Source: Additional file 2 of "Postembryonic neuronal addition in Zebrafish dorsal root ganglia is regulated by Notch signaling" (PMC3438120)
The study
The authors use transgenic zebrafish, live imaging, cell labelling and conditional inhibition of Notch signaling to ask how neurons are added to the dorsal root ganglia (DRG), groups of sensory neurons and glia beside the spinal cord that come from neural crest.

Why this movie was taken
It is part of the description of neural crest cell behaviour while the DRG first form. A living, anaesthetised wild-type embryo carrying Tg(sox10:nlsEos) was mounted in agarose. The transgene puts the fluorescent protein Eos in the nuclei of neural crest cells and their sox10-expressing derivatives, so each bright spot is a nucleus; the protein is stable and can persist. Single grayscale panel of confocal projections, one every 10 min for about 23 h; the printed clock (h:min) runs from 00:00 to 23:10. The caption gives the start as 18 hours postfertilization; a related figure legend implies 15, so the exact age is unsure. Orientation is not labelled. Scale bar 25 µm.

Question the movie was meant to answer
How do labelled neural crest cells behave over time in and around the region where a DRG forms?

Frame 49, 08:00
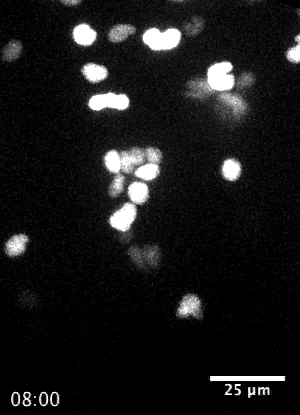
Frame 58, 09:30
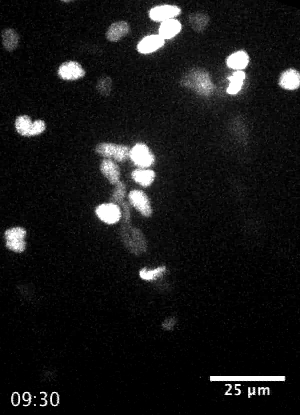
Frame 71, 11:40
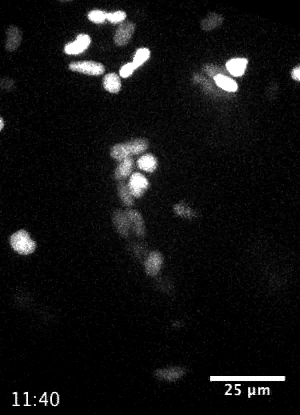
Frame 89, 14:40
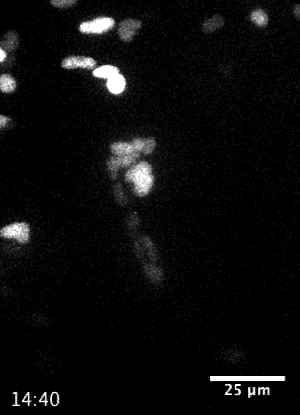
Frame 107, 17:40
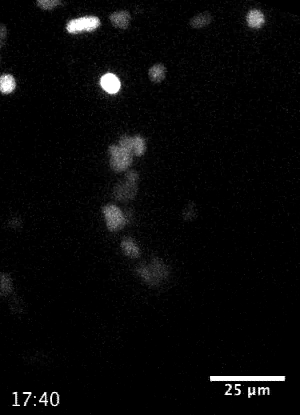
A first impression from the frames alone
A depth change separates two populations: most column cells remain while the mobile bright cells vanish together. Between 13:10 and 13:50 the bright elongated cells beside, across and below the column nearly all disappear. The dorsal cluster, its two bright flank nuclei, the dim ventral file and several dorsal cells remain. This accidental optical sort suggests that the column and the fast axial movers lie at different depths. Zebrafish crest is known to use a medial path beside the neural tube and a later lateral path under the skin used by pigment precursors, which is less segmental. Many cells I described as stream switching, passing through the group or being repelled could then be lateral-path cells crossing in projection. Which layer was lost is not known.

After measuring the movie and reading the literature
A depth cut unmasks cells crossing over ganglion
In one 10-minute step part of the imaged depth seems to have been cut away, and both of the two cells that had just passed sideways across the forming sensory ganglion went with it while the ganglion stayed, so these two were probably crossing at another depth rather than moving through the group.

Two tests this claim needs cannot be run: there is no depth data for this movie and no marker of cell type. A third, whether the lost cells were the mobile ones, came out against (10 lost and 15 kept tracks, p=0.22).

What is seen is solid. Between frames 82 and 83, one 10 min step, 18 of 41 nuclear peaks around the forming ganglion vanish and 0 of 24 appear. Most lost bright nuclei fall to 1-5% in place, while the column keeps about 91%. Migration, death or dimming of the laser cannot do that; loss of part of the imaged depth can. Smaller one-sided losses follow at frames 95 and 107, which suggests a reset every 2 h, but only 3 of 11 such boundaries are clear and the Methods passages found do not mention one.

In frames 59-82 two nuclei cross the column or its ventral file sideways. Both are lost at the cut (2 of 2). The first parks beside the column, dims in place at frame 71, recovers and then disappears, as a nucleus at the edge of the imaged depth would. It also dims at 76 and 80, so drift may contribute. These two passages are best read as overlaps in projection. A third bright nucleus, which descends through the column in frames 53-58, disappears before the cut and is untested. Two of two bright flank nuclei stay after the cut, but their entry was not tracked.

Which side was lost is inferred from one other embryo. In Additional file 3, nuclei appear and vanish with a horizontal nerve, taken as the lateral-line nerve, in 18 of 21 steps (1 against, 2 ties), and none of the events falls in the ganglion column. However, 39 of 74 events lie off the nerve, so it marks a layer and not a cell type. A superficial loss is likelier than a deep one, not shown; the ventral file's dimming at the cut is a point against. Nucleus B, moving about 78 um/h along a horizontal line, resembles the nuclei on that nerve; lateral-line glia and pigment precursors both remain possible.

Figure 2, the only figure of this experiment, is cropped to the column and does not show the step. I did not score the paper's claim that no cells enter after 10 h. Two crest routes (PMC3548841) and Schwann cells following lateral-line axons (PMC3957165) are known, and later work tracks trunk crest in three dimensions (PMC9214262). What remains is a caution about two nuclei in this movie.

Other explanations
Rapid migration out of view: under 0.01; static cells vanish in one step, 0 arrivals.
Synchronous death or photoconversion: under 0.02; A, 1 of 1 followed in place, dims and recovers at 71-77.
Laser or contrast drop alone: under 0.03; saturated lost nuclei fall to 1-5% while the column keeps 91%. An added gain or offset change is possible since background and file fall.
Lost layer is deep: about 0.3; not excluded. File dimming would fit a cut near the file, though lost haze contributes.
All lost cells are pigment-path crest: about 0.3; no marker tests this.
Sample tilt or z-drift instead of a block reset: about 0.2; fits A's dimming at 76 and 80, and still gives a depth sort.
All earlier joining was an overlap illusion: about 0.05; 2 of 2 bright flank nuclei stay after 83, but I did not track their entry.

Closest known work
Nearest opened: PMC3548841 (passages): early ventro-medial and late dorso-lateral crest routes, segmental stream on the medial one. Same: two routes at different depths. Differs: no depth cut and no crossing cells re-read. PMC3957165 (passages): Schwann cells co-migrate with lateral-line axons, migrating at 24 hpf. Same: the cell class inferred for B. Differs: not shown over DRG. PMC9214262 (passages): trunk crest tracked in 3D in 70 um stacks with drift correction, DRG from followers on the medial path; differs in using the depth this movie lacks. PMC6489353 opened, keywords gave no match. PMC4893160, PMC9129880: abstracts only. Left as new: only the re-reading of two nuclei in this movie.

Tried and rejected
Speed as sorting variable: not significant at any of 3 cuts. A loss at every 12-frame boundary: clear and one-sided at only 3 of 11. A 12-frame pattern in S3: not seen. S3 events confined to the nerve row: rejected, 35 of 74. Ventral-file intensity as a guide to the cut side: confounded by haze and crossing cells. Nuclear sharpness as a depth cue: not run, nuclei saturated.

